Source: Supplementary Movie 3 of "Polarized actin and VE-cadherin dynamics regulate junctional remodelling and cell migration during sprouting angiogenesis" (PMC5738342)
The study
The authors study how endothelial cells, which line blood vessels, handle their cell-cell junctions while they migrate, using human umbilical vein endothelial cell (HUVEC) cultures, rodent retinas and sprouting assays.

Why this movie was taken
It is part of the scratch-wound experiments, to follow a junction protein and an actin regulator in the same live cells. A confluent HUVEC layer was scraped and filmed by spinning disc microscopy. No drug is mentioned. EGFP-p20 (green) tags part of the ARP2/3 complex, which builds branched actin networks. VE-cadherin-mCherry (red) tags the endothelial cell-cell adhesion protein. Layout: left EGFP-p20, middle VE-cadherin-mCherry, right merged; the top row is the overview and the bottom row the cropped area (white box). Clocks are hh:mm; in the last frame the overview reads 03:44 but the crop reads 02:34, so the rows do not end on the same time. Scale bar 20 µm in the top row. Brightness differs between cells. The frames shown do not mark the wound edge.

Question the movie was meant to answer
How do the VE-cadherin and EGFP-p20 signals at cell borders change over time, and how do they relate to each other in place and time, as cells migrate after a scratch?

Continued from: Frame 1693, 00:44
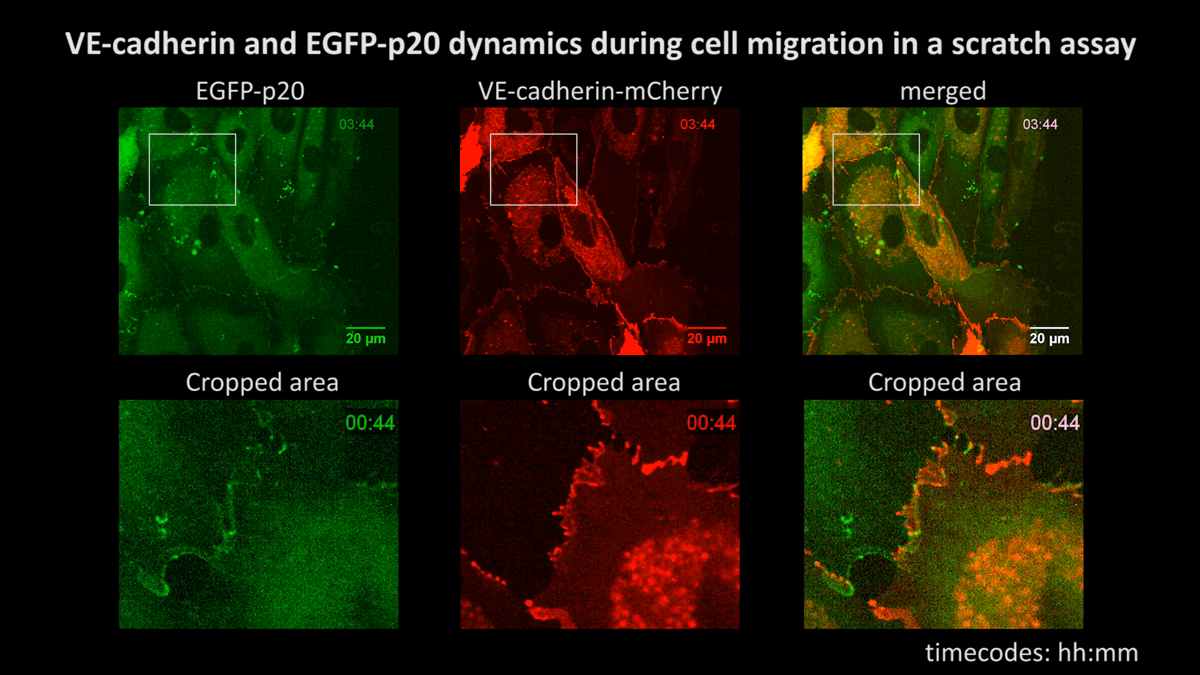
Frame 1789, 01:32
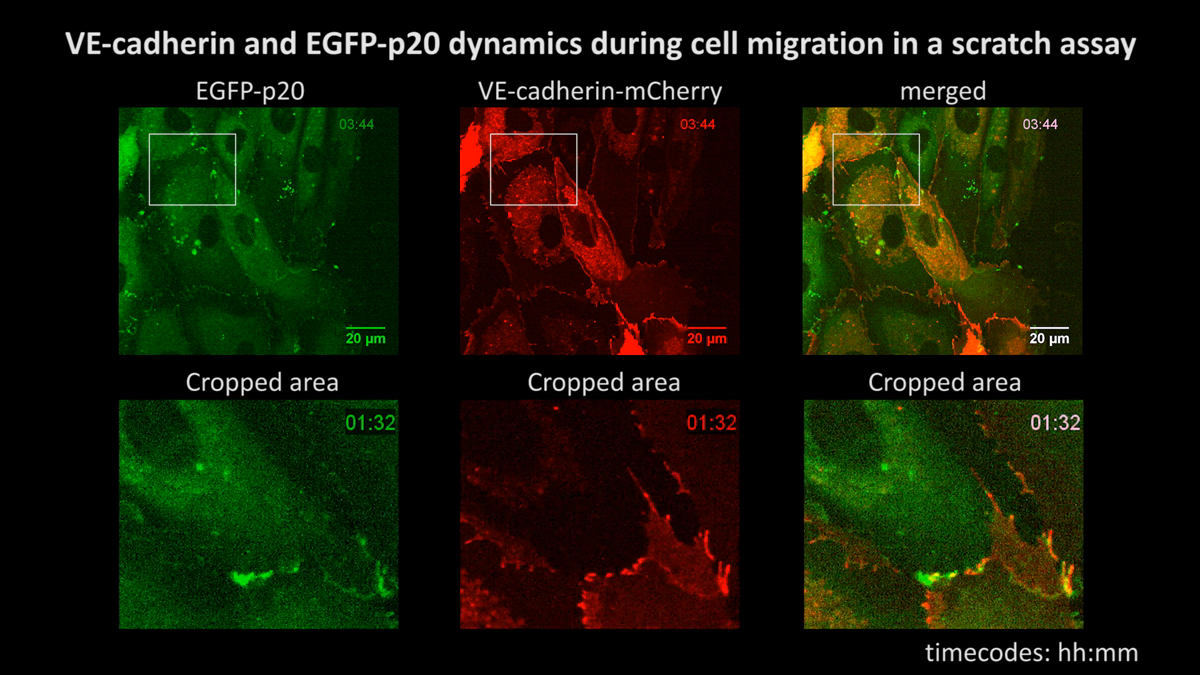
The boxed cell keeps migrating away, its vesicle-rich centre leaving the close view by about 01:30, while the upper-left neighbour follows so closely that its nucleus enters. Contact between them is continually rebuilt during this exchange.

The p20 line suspected at 00:44 was probably a real protrusion: by 00:46-00:54 it bows inward from the comb, and dim VE-cadherin fills the overlap behind it. The spent upper bar is renewed too. It has broken into beads by 00:50; at 00:52 a bright, U-shaped p20 edge surrounds it, VE-cadherin spreads inside, and by 00:58-01:00 a compact plaque has replaced the beads, turning spiky by 01:02. The cycle repeats nearby, where a p20 arc borders a spreading plaque at 01:08. By 01:32 that plaque is a sheet about 12 µm across, with p20 along its inner margin and beside its outer spikes. Branched actin at the edge with adhesion behind fits all three, while the long VE-cadherin strand trailing from the sheet suggests tension between separating cells.

The lower gap is sealed less simply. It has almost closed by 00:52, reopens to about 30 µm² by 01:10 with p20 on its rim at 01:06, and closes again by 01:14, when an almost continuous VE-cadherin line forms. Resealing therefore took repeated attempts. The compact p20 patch beside spikes at 01:32 could be new recruitment or a mobile aggregate.

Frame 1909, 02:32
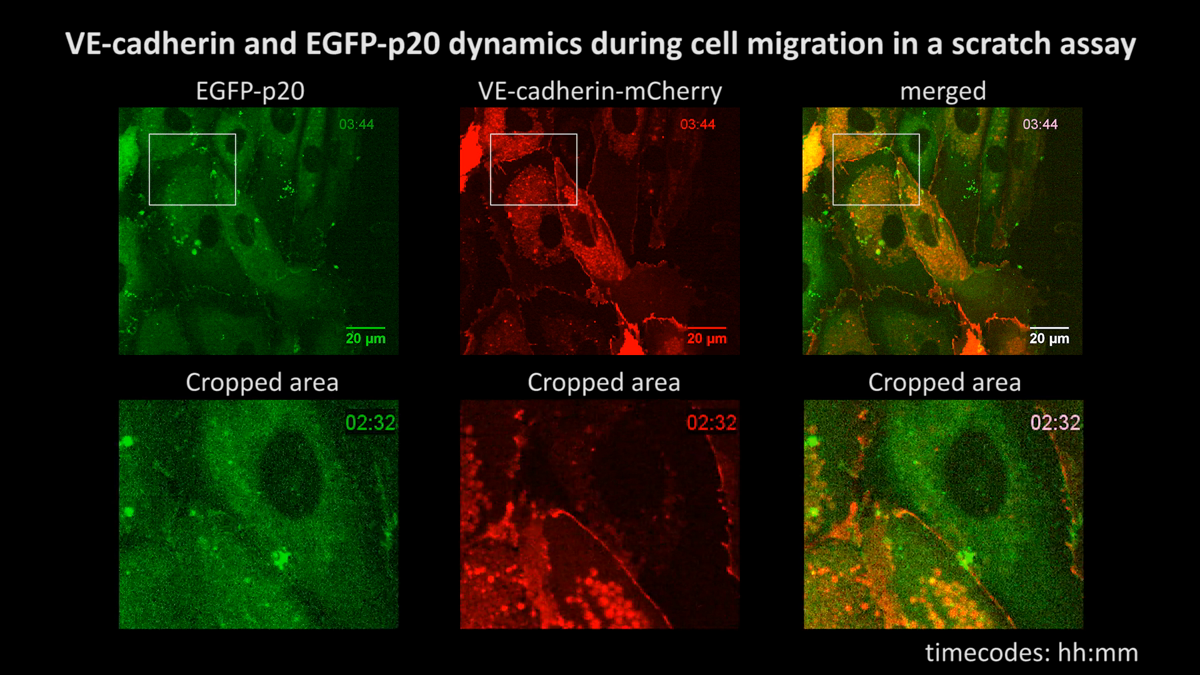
The follower crossing the close view keeps migrating, its nucleus advancing about 20 µm, while its VE-cadherin contacts diverge. On its leading side EGFP-p20 lights up along the dashed VE-cadherin line from 01:42, directly on it rather than beside it, and the line becomes nearly continuous by about 01:54-02:02. Short teeth return there after 02:08. In other endothelial work small lamellipodia maintain such lateral junctions while cells slide past one another (PMC7815704), which would suit this place.

The border behind the follower, facing the boxed cell, alternates instead between a smooth line and brief bulges. Scalloped p20 loops several micrometres across appear beside it at 02:06 and 02:18, each edging dim VE-cadherin that spreads beyond the line. The VE-cadherin from the first lingers at 02:08, after its p20 edge has gone; that from the second turns spiky at 02:20, and the border is again a narrow line by 02:24. These bright loops behave like junctional protrusions rather than aggregates. The compact clumps left at 02:22 could be their collapsed remains or unrelated bodies.

The sheet-like plaque moves out of view with the boxed cell by about 02:10. A new one appears where two vesicle-rich neighbours, one probably the boxed cell, press together beneath the follower: a dense band by 02:12 and a broader, dimmer strip by 02:32. p20 segments border it at 02:22 and 02:30, but no arc is seen to precede it, so its origin stays open.

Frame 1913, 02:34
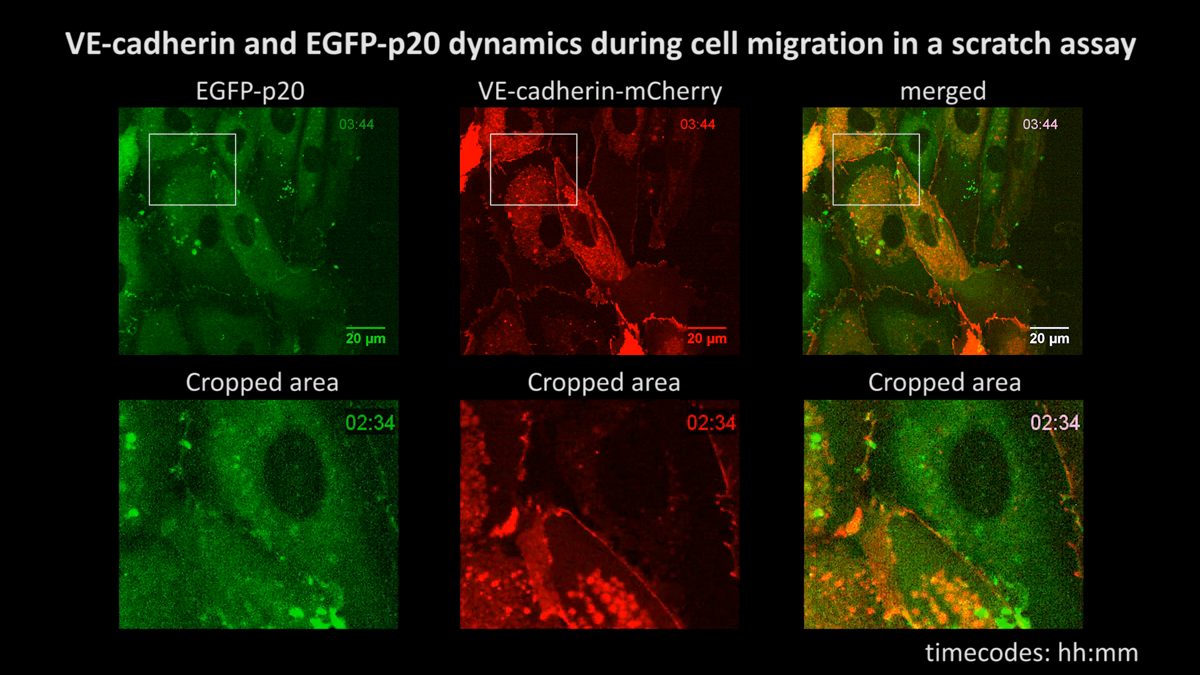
VE-cadherin gathers at one corner of the three-cell meeting point while the plaque beside it persists. Within two minutes the branched patch left of the follower's lower tip condenses into a dense wedge about 5-6 µm long, and the jagged border above it narrows to a beaded line. Contraction of overlapping membrane probably packs the cadherin together, though sharper focus could exaggerate this. The neighbouring strip stays broad and dim, so adjacent contacts are in different phases.

EGFP-p20 brightens again in short segments along that beaded border, close to the VE-cadherin, where it was weak at 02:32. This could be ARP2/3 returning to a consolidated junction, but no later frame shows whether overlap follows. The clump of 02:32 is gone, and larger, lobed ones with little VE-cadherin lie about 10 µm away; they could be mobile aggregates or a new ruffle that has not yet gathered adhesion.

Across the movie, the clearest p20 arcs were brief edges of growing overlaps: VE-cadherin filled in behind them, remained after they faded, and then condensed. That supports local, repeated junction renewal during migration, but remains a correlation.

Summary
These endothelial cells migrate as a connected but fluid sheet: neighbours move at different speeds and trade positions while VE-cadherin contacts are continually rebuilt. In the overview (00:00-03:44), cells spread past the wound margin by 01:06. A hole then opens behind the wound-edge cells, from about 00:42, reaches roughly 540 µm² by 01:46 and is resealed by about 03:00. The boxed cell becomes a tapered wedge and by 03:44 has spread a lamella into the wound.

The close view (00:00-02:34) shows the junctional cycle beneath this movement. On the upper border, p20 arcs at 00:06-00:07, 00:17, 00:23 and faintly 00:28-00:29 each accompany growth of one VE-cadherin plaque, from about 29 to nearly 80 µm². A second plaque fills in behind a p20 line at 00:26-00:34. By 00:42 both have collapsed into combs and bars, probably under actomyosin tension, and gaps open beside them. New p20 edges and plaques follow at 00:44-01:00, 01:08-01:32, 02:06 and 02:18. The lower gap nearly closes at 00:52, reopens by 01:10 and closes by 01:14. Adhesion is lost only locally, while most contacts change form.

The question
VE-cadherin alternates between interrupted lines or spikes and broad plaques, while p20 appears at borders as brief, thin lines. At growing overlaps, p20 forms the outer edge with dim VE-cadherin directly behind it. The edge usually fades within one or two minutes, whereas the plaque stays longer, becomes toothed and condenses. The arrowed plaque at 00:34, without p20, shows the same order. At a straight lateral border (01:42-02:02) the two signals instead coincide along one line. This agrees with ARP2/3-driven junctional lamellipodia described elsewhere (PMC7815704).

The movie answers clearly for where the signals lie and for their order at several overlaps. It does not test cause: nothing is perturbed, and one- or two-minute sampling does not show p20 arriving before VE-cadherin, only leaving first. Overexpression and focus changes also limit it.

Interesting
First, p20 lines the rims of gaps, both the small one (00:36-00:48, 01:06) and the large hole (01:38-02:04), and both reseal. Cells may sense lost contact and protrude into the space. I am confident of the gaps, less of the mechanism. Laser-made gaps with and without the ARP2/3 inhibitor CK-666, plus a membrane marker, would test it.

Second, the upper plaque grew in bursts about 6-10 minutes apart, close to the 6-minute oscillation of junctional lamellipodia in zebrafish vessels (PMC6119192), while adjacent contacts of the same cell were in different phases (00:34, 02:34). A local timer, such as cadherin density or tension, could set this; the cause is a guess. A junctional tension sensor or local myosin activation could test it.

Third, bright p20 clumps are probably of more than one kind. Granules bared in the hole stay on the substrate while cells move, so they are likely debris. But the lobed burst at 00:22-00:27 and the scalloped loops at 02:06 and 02:18 were accompanied or followed by VE-cadherin fringes, as protrusions would be. Others remain unidentified. Endogenously tagged p20 filmed with actin and membrane markers would separate them.

